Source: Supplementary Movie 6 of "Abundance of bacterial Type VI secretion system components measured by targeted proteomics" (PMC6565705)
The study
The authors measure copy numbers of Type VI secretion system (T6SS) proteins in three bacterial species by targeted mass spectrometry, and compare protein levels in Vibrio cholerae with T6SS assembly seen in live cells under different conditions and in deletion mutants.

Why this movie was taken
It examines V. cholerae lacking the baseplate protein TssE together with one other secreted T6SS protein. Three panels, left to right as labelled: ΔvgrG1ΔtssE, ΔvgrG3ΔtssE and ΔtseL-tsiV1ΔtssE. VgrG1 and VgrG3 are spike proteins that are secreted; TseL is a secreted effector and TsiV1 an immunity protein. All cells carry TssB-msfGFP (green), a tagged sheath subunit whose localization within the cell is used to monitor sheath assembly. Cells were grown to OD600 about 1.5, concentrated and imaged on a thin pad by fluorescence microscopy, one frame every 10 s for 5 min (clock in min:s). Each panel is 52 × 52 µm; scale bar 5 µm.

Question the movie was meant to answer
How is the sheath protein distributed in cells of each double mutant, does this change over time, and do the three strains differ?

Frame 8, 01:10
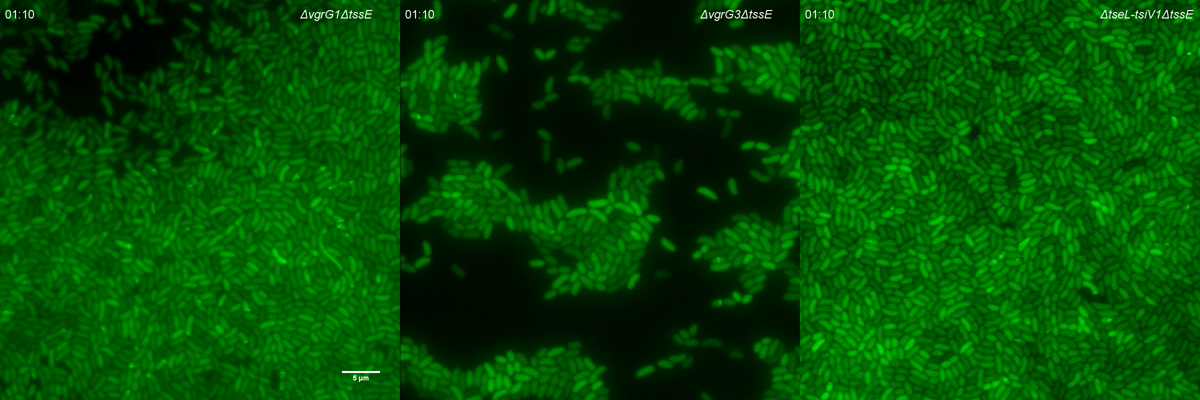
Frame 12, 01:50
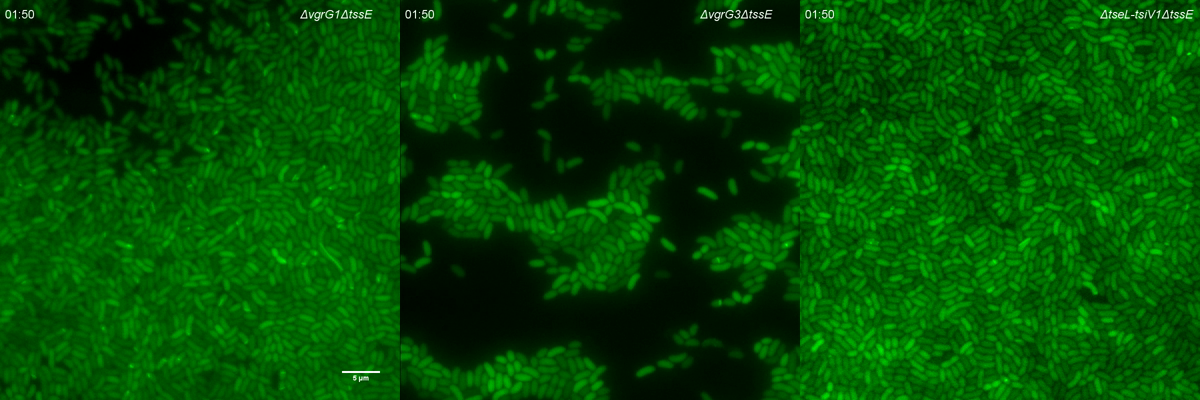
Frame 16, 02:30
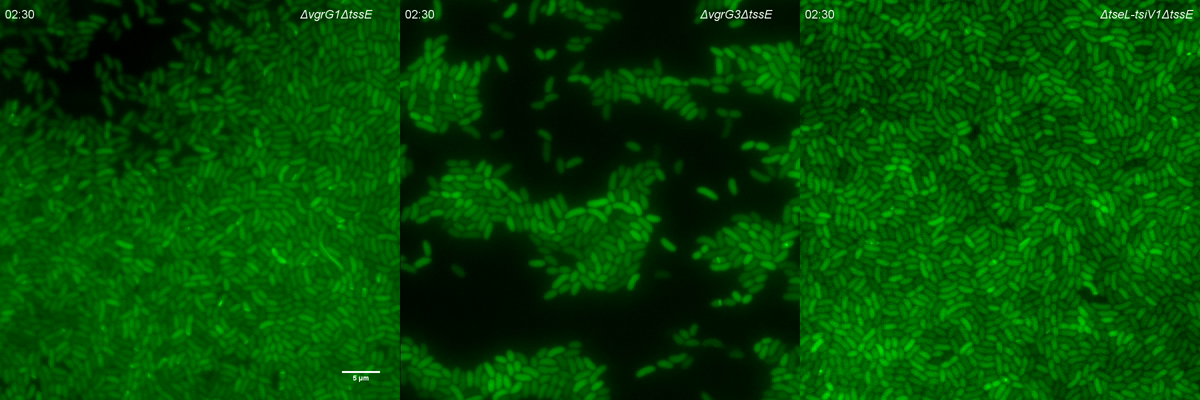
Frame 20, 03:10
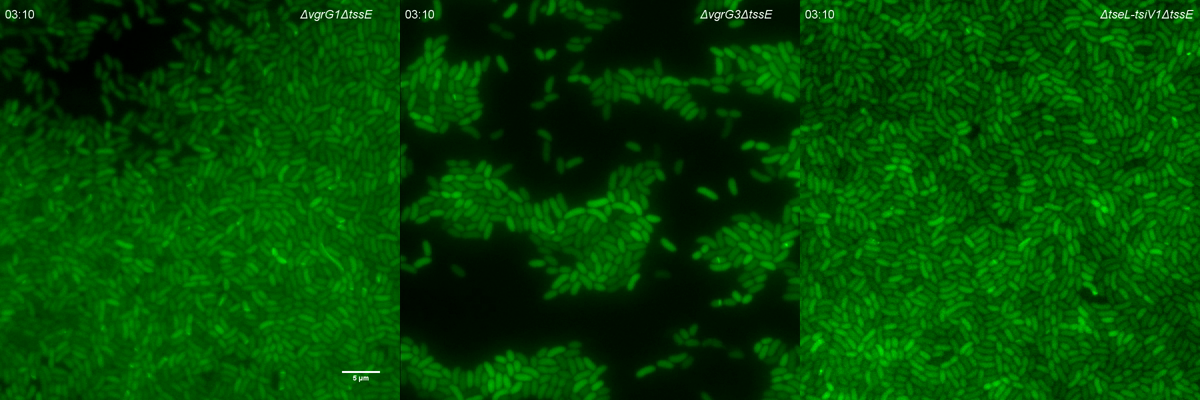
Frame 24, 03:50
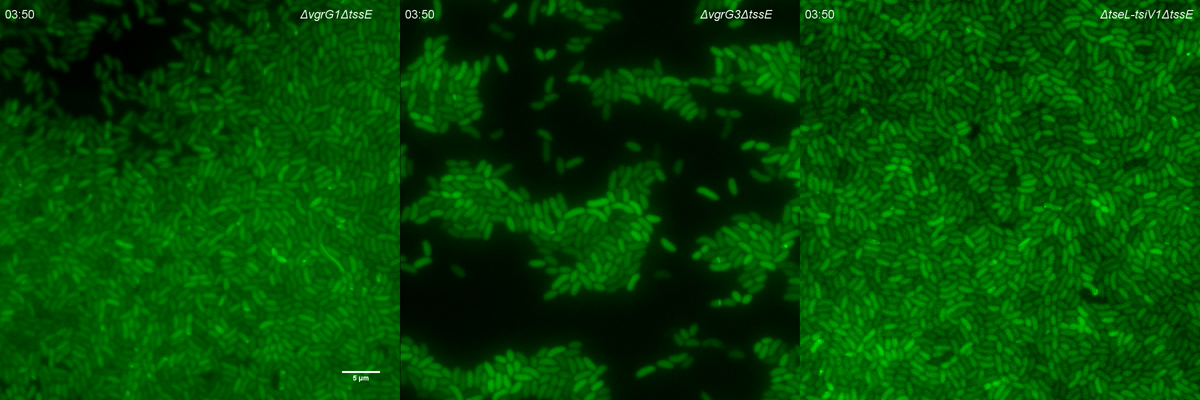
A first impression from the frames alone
Sheaths without TssE extend at an ordinary pace, then stand for minutes before contracting. Seen: the long rod reaches nearly 5 µm by 01:10 at roughly 0.05 µm/s, then stays extended for about three minutes before contracting. A bar in another cell of the strain stands about two minutes before it condenses and clears. Known: wild-type sheaths assemble in about 20–30 s. Inference: losing TssE may impair the contraction trigger as well as initiation, while leaving extension and ClpV recycling largely intact. The missing VgrG1, the filament's abnormal shape or chance could equally explain the wait, because wild-type sheaths can also dwell and only a few events are seen.

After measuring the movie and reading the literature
Long bacterial sheath waits minutes, then splits
In one elongated cholera bacterium lacking TssE and VgrG1, a 4 µm sheath formed at normal speed, stood still for about three minutes and collapsed as two pieces; minute-long waits were also seen in ordinary cells lacking TssE and in cells that still have it, so the movies do not show that losing TssE causes the wait.

What could not be tested comes first: whether sheaths without TssE wait longer than sheaths with it. Nearly all scored sheaths were already standing when the movie began, and wild type at the matched density is too crowded to follow.

The sheath in the elongated ΔvgrG1ΔtssE cell is real and clear. Its tip advances about 1.7 µm in a minute, close to 28 nm per second, agreeing with 23 nm per second published for the parent strain and about half the first reader's figure. It reaches about 4.3 µm by 70 s, stands until 250 s, and contracts within one 10 s step. The first reader missed how: one continuous rod becomes two bright pieces, about 1.5 and 1.1 µm long, nearly 2 µm apart. Total signal is roughly conserved and both vanish within 30 s, so clearance looks intact. This is one event; two sheaths lying end to end are unlikely but not excluded.

Long waits need neither the filament nor the missing VgrG1. Three ordinary-length cells of the strain held structures at least 130-210 s before they condensed. In the ΔtssE single mutant, 5 of 14 most-changing sites stood for at least 50 to 240 s and then went, four with visible condensation; 2 of 14 never moved.

But waits of 70-120 s also occur with TssE present, and only two of the five ΔtssE bars exceed that range. On an automated score 0.94 of foci remain after 120 s in ΔtssEΔvasX+vasX against 0.51 in ΔtssEΔvasX+tssE in the same movie, and 0.95 in ΔtssE. Against this, the ΔvgrG1ΔtssE panel itself scores 0.76, near ΔvasX at 0.70, and crowded wild type 0.92. The score cannot tell standing rods from static clusters. ΔtssE cells also have about 40-fold fewer sheaths (Fig 5), which alone might lengthen waits. A weakened trigger is therefore an idea, not a finding.

The source paper gives counts and stills; I found no timing or splitting. Enteroaggregative E. coli sheaths wait 236 ± 106 s and 16.6% split towards both ends, which that study says is absent from V. cholerae. Sheath speed in ΔtssE has been examined before. What remains new is one probable split in a V. cholerae filament.

The deciding test is the time from full extension to contraction in ΔtssE, in wild type with sheath number lowered another way, and after titrated TssE return, imaged every 1-2 s.

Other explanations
1) The wait is within the ordinary range for V. cholerae sheaths: about 0.4. For: TssE-positive rods wait 70-120 s; EAEC sheaths 236 ± 106 s. Against: 230-240 s bars in ΔtssE and the Movie 5 pair.
2) Low sheath number (0.065 versus 2.77 structures/cell, Fig 5a), with less triggering or less competition for subunits, lengthens waits without a direct role for TssE: about 0.3. Not separable here; loose persistence is also high in sparse late-growth WT (0.86-0.98), where TssE is low too.
3) Static or clustered sheaths inflate the ΔtssE score: about 0.35 as a major contributor. Against: 4 of 5 scored bars condense and clear.
4) Growth phase: OD0.6 panels turn over faster (WT 0.54, ΔvasX 0.24); the Movie 5 pair argues against it as the whole cause.
5) Missing VgrG1 or filament shape is required: 0.1; contradicted by ΔtssE-only ordinary cells.
6) The split is two sheaths end to end or overlapping: 0.25. For: uneven brightness along the rod (about 0.2 left, 0.3 right). Against: no gap for 180 s, both contract within one 10 s step.
7) Bleaching, drift, focus or splicing: below 0.03.

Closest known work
Nearest: PMC6450956 (opened by passages): enteroaggregative E. coli sheaths stay extended 236 ± 106 s and 16.6% split into two fragments contracting to both ends; states non-canonical contractions are absent from V. cholerae. Left as new: one probable split in V. cholerae, in a ΔvgrG1ΔtssE filament.
PMC6745524 (opened by passages): V. cholerae parent sheath 23 nm/s; sheath speed already examined in a ΔtssE background (with and without TagA); parental sheaths can stay extended, ΔtagA sheaths contract soon; cites bending and breaking in E. coli ΔtagA; ΔtssE makes about 1000 times fewer structures. So normal extension without TssE is not new; a ΔtssE wait was not in the passages read.
PMC5511345 (opened by passages): several-µm V. cholerae sheaths in spheroplasts contract to 48.7%; no split found.
PMC7545191 (opened by passages): ΔtssE with non-contractile sheath makes long pole-to-pole rods; reports no contractile sheath-tube assembly in baseplate mutants, unlike here.
PMC4604203 (abstract only): baseplate triggers contraction in phages.
Vettiger & Basler 2016, the main earlier ΔtssE imaging study, was not found in the open collection and was not read.

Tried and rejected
Automated rod finder mostly picked cell bodies and panel edges: not used. First persistence score (520 foci/frame in ΔvgrG1ΔtssE) counted cell texture; replaced by a stricter, resolution-matched one, kept as suggestive only because it is saturated in WT OD1.5 (0.92) and gives 0.76 in the strain in question. ΔvgrG3ΔtssE (0.98) and ΔtseL-tsiV1ΔtssE (0.95) scores may be dominated by bright cells: not used. ΔvasX candidate for a second split: a rod resolves into two spots at frames 14-18, but could be two sheaths or uneven clearance. No survival analysis: one event with an approximate start and end.

